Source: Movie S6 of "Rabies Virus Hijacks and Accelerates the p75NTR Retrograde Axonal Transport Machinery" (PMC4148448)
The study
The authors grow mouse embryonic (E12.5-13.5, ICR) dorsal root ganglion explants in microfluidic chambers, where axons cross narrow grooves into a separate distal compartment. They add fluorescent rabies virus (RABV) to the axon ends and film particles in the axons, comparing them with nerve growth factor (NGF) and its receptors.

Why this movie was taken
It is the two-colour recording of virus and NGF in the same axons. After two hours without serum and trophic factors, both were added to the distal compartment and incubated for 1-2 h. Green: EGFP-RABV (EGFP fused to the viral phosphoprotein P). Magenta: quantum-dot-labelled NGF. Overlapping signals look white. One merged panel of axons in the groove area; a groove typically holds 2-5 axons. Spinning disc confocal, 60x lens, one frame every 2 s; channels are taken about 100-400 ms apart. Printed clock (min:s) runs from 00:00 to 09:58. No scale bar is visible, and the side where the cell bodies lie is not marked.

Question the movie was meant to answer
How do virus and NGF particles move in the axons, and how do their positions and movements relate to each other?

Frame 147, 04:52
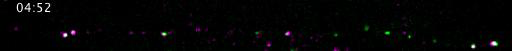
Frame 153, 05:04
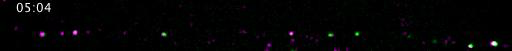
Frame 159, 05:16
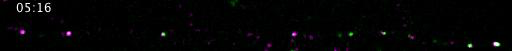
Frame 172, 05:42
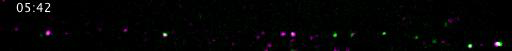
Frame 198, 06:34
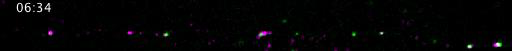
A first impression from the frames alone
A probably shared virus–NGF carrier makes a round trip along the axon. Seen: a dim particle with both signals runs tipward from about 04:42 to 05:12, parks until about 06:34, then a double-labelled carrier leaves that stop in the opposite direction, crosses mid-axon and oscillates from about 08:30. Known: dynein and kinesin can be present on the same endosome. Inference: outward travel and return by one carrier would mean commitment toward the cell body is reversible over a long stretch, and might let virus and NGF revisit distal membrane. Identity through the crossing at 05:12–05:16 is not certain.

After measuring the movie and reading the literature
Virus carrier runs outward, parks, then returns
In one recorded axon, a particle carrying rabies virus and probably a little nerve growth factor ran about a third of the field outward, rested for about 80 seconds and turned back; the first part of the return is secure and the rest is likely.

First, what could not be tested or came out against the claim. No movie here tests motors, membrane or fate, and none of five others repeats the event (0 of 5, several of them weak tests). On the last leg of the return the path lies 1-2 pixels off the outbound lane after drift correction, and green falls by about a fifth. So the full round trip is likely, not proven.

What is seen, in one event, is a virus carrier that runs tipward from x=198 to about x=384 between 04:42 and 05:12, at about 12 pixels per frame. At about 05:08 it meets a retrograde virus carrier. The oncoming one is brighter and green-only, the outbound one dimmer with more magenta. After the meeting each keeps its brightness and colour, and the outbound one is within about 3 pixels of a straight-line prediction. It passed through.

The carrier then rests near x=385 for about 80 s. Green is present in every one of the 41 parked frames without a step. At 06:34 it leaves in the opposite direction at the same speed, and down to x=322 it follows the same lane within drift, with unchanged green. This reversal is the secure part. From 07:22 it crosses three groups of spots and something with the same magenta-to-green ratio settles at x=220.

NGF is the weaker half. The outbound ratio is 0.64, parked 0.44-0.59, green-only references 0.26-0.33, so some NGF is probably present, but magenta and green are up to 3 pixels apart in some outbound frames. An NGF spot from the tip side joined the carrier for frames 157-162 and left alone at 163, so it was not picked up. The later rise in NGF signal at the second stop could be gain, a neighbour or quantum-dot switching.

Long tipward runs are rare: in this movie the search gives 26 leftward green hits and 4 rightward, with 3 rightward after shuffling; this run is by far the strongest and the only one found in both channels. The paper reports anterograde velocity fractions and its Fig 5D shows undiscussed tipward virus runs, but I found no described reversal. Adenovirus CAV-2 was already shown moving outward, stopping and turning back in axonal carriers of this class, and NGF moves tipward in DRG axons. This is one new example of a known behaviour.

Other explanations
1) Swap at the 05:08 crossing, about 5%: would need brightness, colour and position to exchange in one frame, against the prediction.
2) Swap during the park, about 8%: an NGF spot arrives at 156-157 and leaves at 163, and other spots pass at about 183-196; against it, continuous green of steady size.
3) Swap or different particle in the triple crossing at frames 223-237, about 20%: the 1-2 px lane offset and the green loss count for it; M/G near 1 kept on both sides (1.0/0.96/0.97) and neighbours keeping their positions count against it.
4) Different axons or free extracellular particle for the secure part, about 3%: lane match and directed constant speed count against it.
5) Virus with a separate nearby NGF carrier rather than one compartment, about 40%: M/G is only modestly above green-only references, video chroma is compressed, and magenta sits 1.5-2.9 px from green in some outbound frames (144, 147, 148, 150) and 0-0.5 px in others.
6) NGF gain at the second stop versus quantum-dot switching or a close neighbour: undecided; magenta also spikes briefly while parked (frames 184-185, 190).

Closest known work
PMC2677547 (opened, passages): adenovirus CAV-2 in motor-neuron axons is bidirectional (13% anterograde); single virions change direction, one shown moving anterogradely, stopping and turning retrograde; bidirectional in embryonic DRG (data not shown); carriers hold tetanus toxin and p75NTR (data not shown for p75NTR); kinesin-1 and dynein. This is the nearest. Left as new: only that one rabies virus carrier, probably with NGF, does the same over a long stretch.
PMC4735336 (opened, passages): about 10% of fluorescent NGF vesicles move anterogradely in compartmented DRG axons when NGF is added to axons; no virus.
PMC6070286 (opened, passages): RABV velocity histograms include anterograde values; no round trip in passages read.
PMC6385319 (abstract only): Rab5 endosomes bidirectional over long range in axons.
PMC4148448: source paper.

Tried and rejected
Extending the run back to frame 127: plausible path, but intensity doubles at a crossing; not claimed. An earlier draft said the carrier reversed twice; only one reversal (outward to return) is shown. Pick-up of the NGF met at the stop: rejected, since magenta falls when that spot leaves at frame 163. Automatic search for repeats: no convincing case; S2 hits equal the shuffled null. Conversion to micrometres: no scale bar in the movie and no pixel size found. Motor inhibition cannot be tested from these files.

